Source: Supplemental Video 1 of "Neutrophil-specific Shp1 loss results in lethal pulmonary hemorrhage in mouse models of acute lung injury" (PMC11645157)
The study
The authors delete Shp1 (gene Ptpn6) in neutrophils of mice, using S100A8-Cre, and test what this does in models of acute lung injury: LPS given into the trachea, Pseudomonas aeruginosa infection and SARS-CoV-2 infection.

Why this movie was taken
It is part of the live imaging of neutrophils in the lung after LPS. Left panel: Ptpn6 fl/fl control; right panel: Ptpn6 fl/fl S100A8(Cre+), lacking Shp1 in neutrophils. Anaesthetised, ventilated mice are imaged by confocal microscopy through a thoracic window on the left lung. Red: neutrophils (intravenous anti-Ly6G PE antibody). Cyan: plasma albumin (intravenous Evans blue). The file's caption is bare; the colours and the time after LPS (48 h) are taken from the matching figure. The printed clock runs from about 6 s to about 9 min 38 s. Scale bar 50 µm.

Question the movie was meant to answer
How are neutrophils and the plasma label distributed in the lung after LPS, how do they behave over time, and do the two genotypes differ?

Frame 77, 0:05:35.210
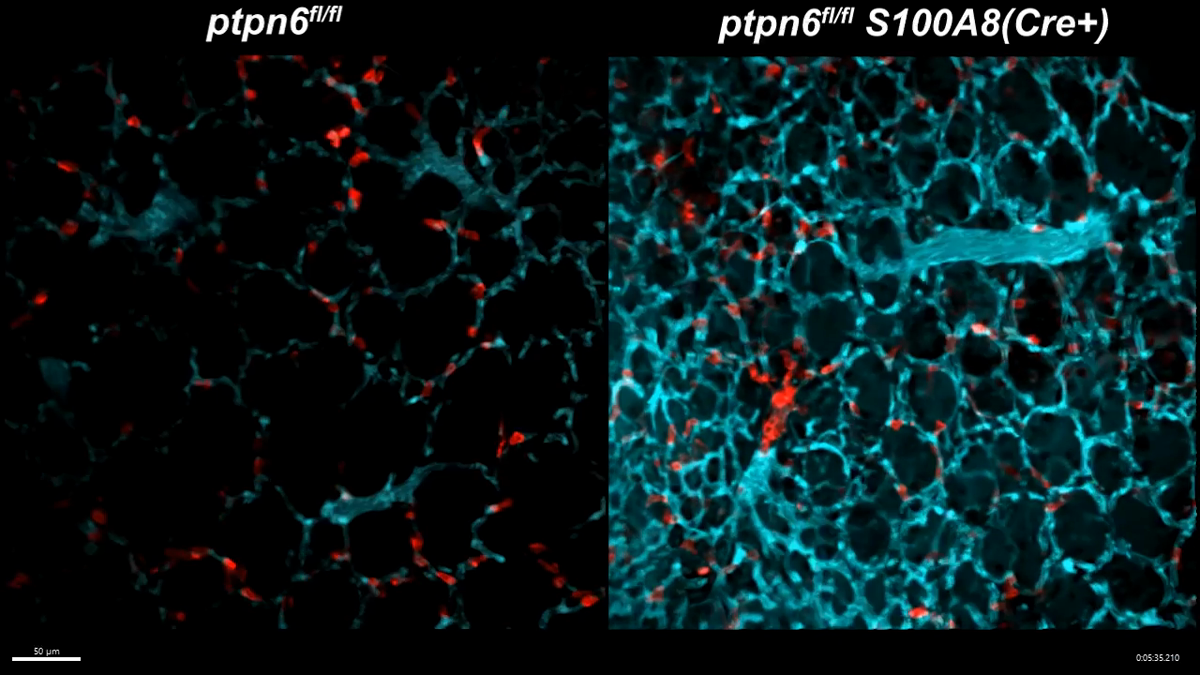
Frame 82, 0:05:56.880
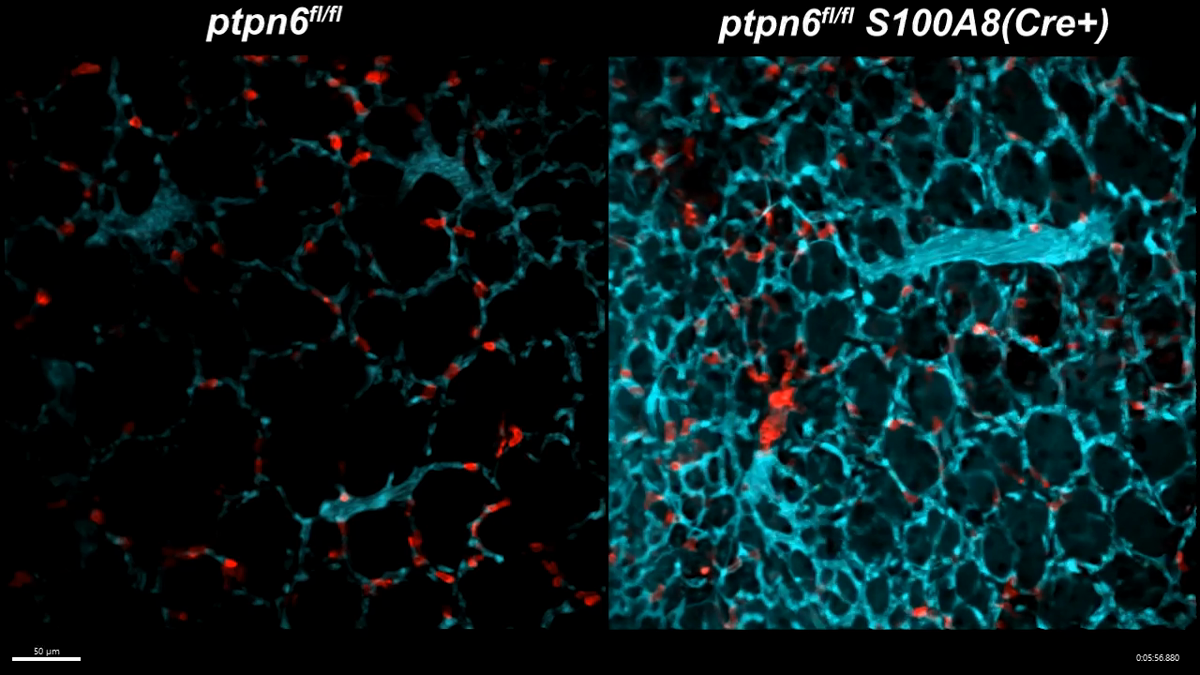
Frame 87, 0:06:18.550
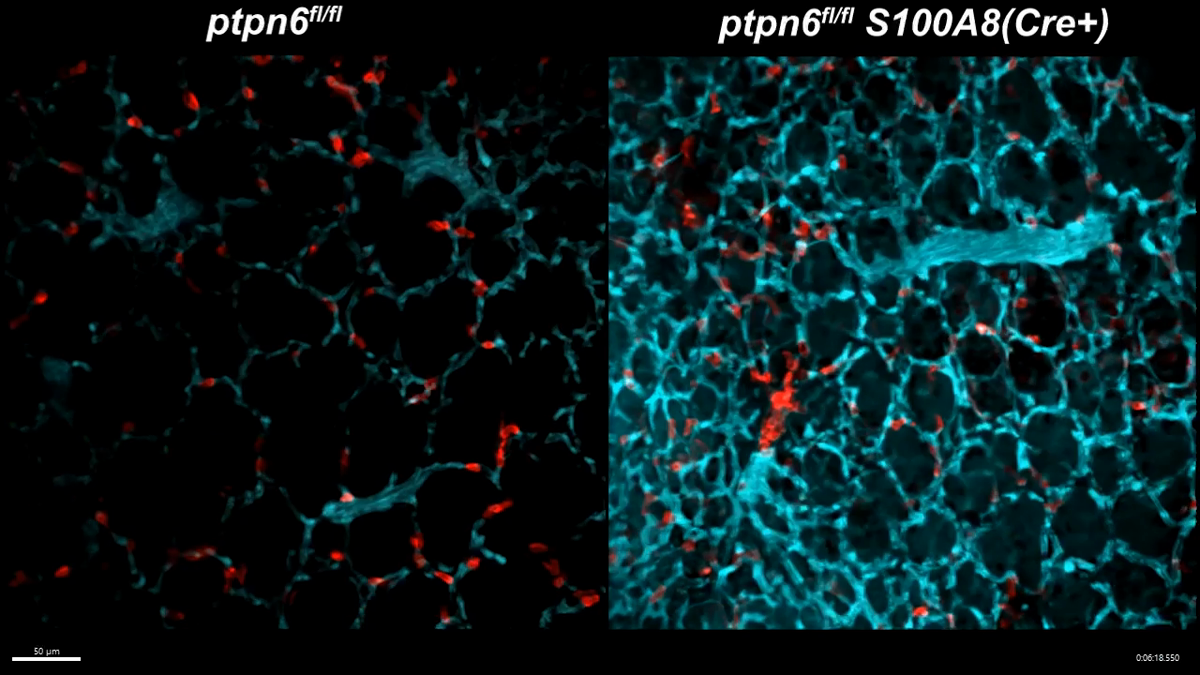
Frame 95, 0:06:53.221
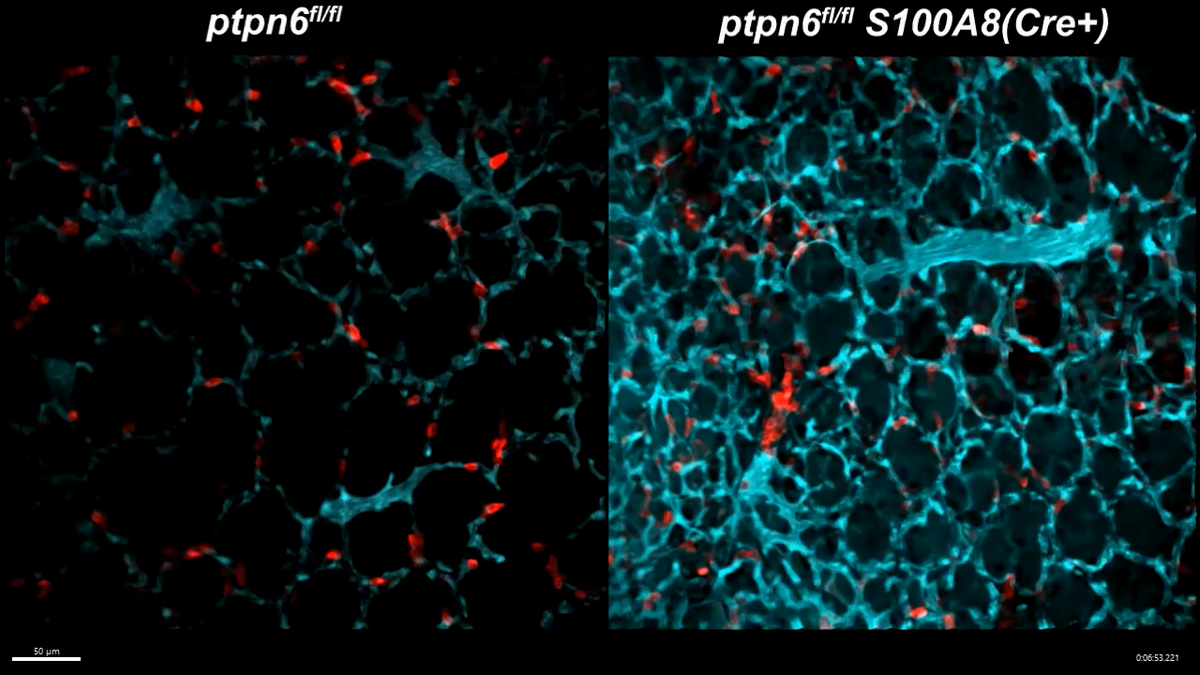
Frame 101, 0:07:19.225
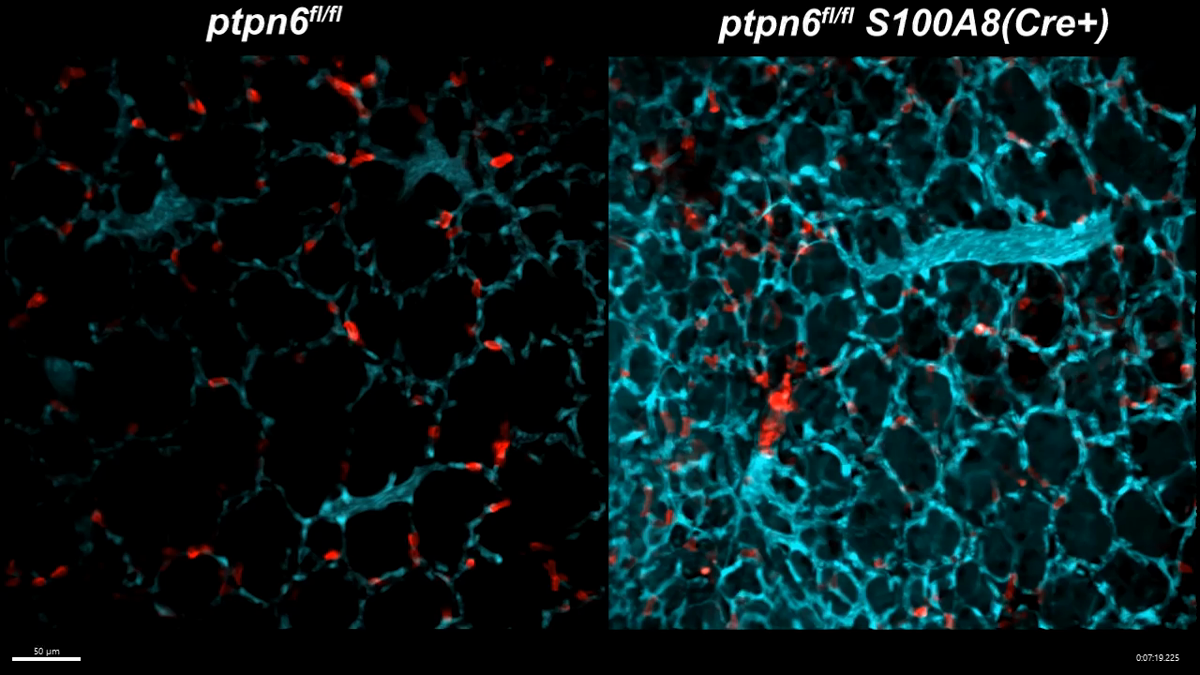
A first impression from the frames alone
A lone neutrophil crawls along the lumen to the mass and reaches its tip. Seen: a dark body ringed by Ly6G appears in the lumen at about 5:26, moves slowly and persistently toward the mass (about 4 to 5 µm per minute in the notes) and is at its pale tip by the end. Inference: directed crawling onto an existing aggregate would be a way for it to grow, perhaps guided by chemoattractant from the mass (as in neutrophil swarming, known from other tissues). Its slowness also implies weak flow there. It is a single cell.

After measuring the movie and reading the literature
A neutrophil crawls up to a vessel-blocking clump
In an injured mouse lung, one white blood cell creeps along a small vessel towards a clump of the same cells, briefly touches a cell sticking out from the clump, and ends about 11 µm short of it without joining; one such cell cannot show that the clump attracted it.

The test that matters most cannot be run: whether cells approach such masses more often than chance, with flow known. There is one movie, one mass and one cell, and flow could not be measured.

At 48 h after LPS, in the field from the mouse lacking Shp1 in neutrophils, a Ly6G-bright mass plugs a vessel. Below it the lumen is filled with albumin. One cell that excludes albumin and has a Ly6G rim appears at the left wall at about 4:48, plainly by 5:26. Corrected for about 1 µm of drift, it moves 15.9 µm in 4.4 min, or 3.6 µm/min, with straightness 0.61; six static neighbours move 1-4 µm. It advances in steps and stalls near the mass.

The ending was misread. Distance to the mass falls from 30 µm to contact at about frame 128, then reopens to 11 µm. A pale Ly6G-positive cell or protrusion had come out from the mass and withdrew. The crawler was not incorporated, and the mass did not grow: 503 to 415 µm² while other red dimmed similarly.

Was it directed? I cannot tell. The lumen is short and the cell entered from the capillary end, so inward means toward the mass (inference). Of 7 movers starting 8-50 µm from the mass, 3 approached, including this one, and 2 receded; at 50-100 µm, 5 of 19 approached and 10 receded. That shows no attraction but is too few to exclude a local one. Against a wholly ordinary cell: only 3 of 96 tracks here, and 0 of 39 in the control field, went this far in 4.5 min. The other two were not heading to the mass. Published lung crawlers are faster, 5.6-10.9 µm/min.

I favour undirected crawling that ended in a meeting (about 58%) over directed approach (about 22%) and slow carriage (about 15%). Adhesion, attractant, flow and any part played by Shp1 are untested. The slowness does not show weak flow.

The paper reports the clusters and plots their volumes, and Fig. 2E shows this mass; I found nothing on this cell or on cluster growth in its text, Figs 1-2 or Supplemental Figs 4-5. Crawling in lung vessels, clusters enlarging by arriving neutrophils, and crawling toward thrombi are published. What is left is one anecdote, useful as a prompt for tracking in 3D around many clusters.

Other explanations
(1) Directed, swarm-like approach to the mass, about 22%. FOR: sustained approach, top 3 of 96 for persistence, slowing at the mass, a cell reaching out from it. AGAINST: 1 cell, about two choices of direction in a tube, selected after the event, no detectable bias in neighbours, gap reopens to 11 µm. Needed tests that cannot be run here: many cells around many masses, known flow, blocking of LTB4 or CXCR2.
(2) Slow carriage by near-stagnant flow, about 15%. FOR: the mass plugs the vessel, and the cell looks nearer mid-lumen late on. AGAINST, weakly: lumen texture changes between real frames (r about 0.56, against 0.99 in repeats), but the capillary network gives 0.46-0.60 too, so this does not prove flow. Flow direction and speed could not be read: the streak angle was the same (-77°) in two differently oriented vessels, probably an artefact. The reader's 'slowness implies weak flow' is not supported, since an adherent crawler is slow in any flow (established knowledge).
(3) Tissue or focal drift, under 5%: drift about 1 µm, static neighbours. Z movement may explain the appearance but not a 16 µm in-plane track.

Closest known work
Nearest: PMC11615809 (opened by passage): lung intravital microscopy, Ly6G-labelled intravascular neutrophils at 5 s intervals, crawling 5.6-10.9 µm/min. Same behaviour and method; differs in stimulus and in having no large cluster as target.
PMC8089477 (opened by passage): marginated lung neutrophils form clusters that enlarge as circulating neutrophils carrying E. coli stop there; cites crawling toward captured bacteria. Differs: infection, first hour.
PMC4192594 (opened by passage): crawling inside skin capillaries around S. aureus beads, random back and forth, impaired perfusion. Differs: organ, stimulus.
PMC11552338 (opened by passage): flow chamber, healthy neutrophils crawl toward thrombi. Closest to the directed reading; differs: ex vivo, platelet thrombi.
PMC7372224, PMC10777075 (not opened, abstracts): swarming in tissue or on a chip.
PMC11645157 (source, opened): the cluster, not this cell.
Left as new: one anecdotal contact between a crawling Shp1-deficient neutrophil and an arteriole-plugging cluster at 48 h.

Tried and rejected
Flow from texture correlation and streak angle: repeats gave r 0.99 (positive control), but vessels did not separate from the capillary network and both right-hand vessels gave the same angle; uninformative.
Brightest-spot trackers jumped to rim spots and to the mass at contact; replaced by a dark-body track.
Tip by connected component failed in early frames; replaced by a corridor kymograph.
Distance to a fixed tip point gave 2 movers toward and 6 away at 15-75 µm; with distance to the mass edge the near ring is 3 toward and 2 away. Neither shows attraction.
'8% and 7% of tracks are this fast' mixes short fragments; at matched 4.5 min windows it is 3 of 96 and 0 of 39, so my first 'ordinary speed' wording was too strong.
At 3 min windows 19 of 149 Shp1-deficient-field tracks and 1 of 64 control tracks reach 3.6 µm/min. Not claimed as a genotype effect: one field each, identity swaps likelier in the crowded field, control field not drift-corrected and dimmer.
Growth of the mass: none, within dimming.

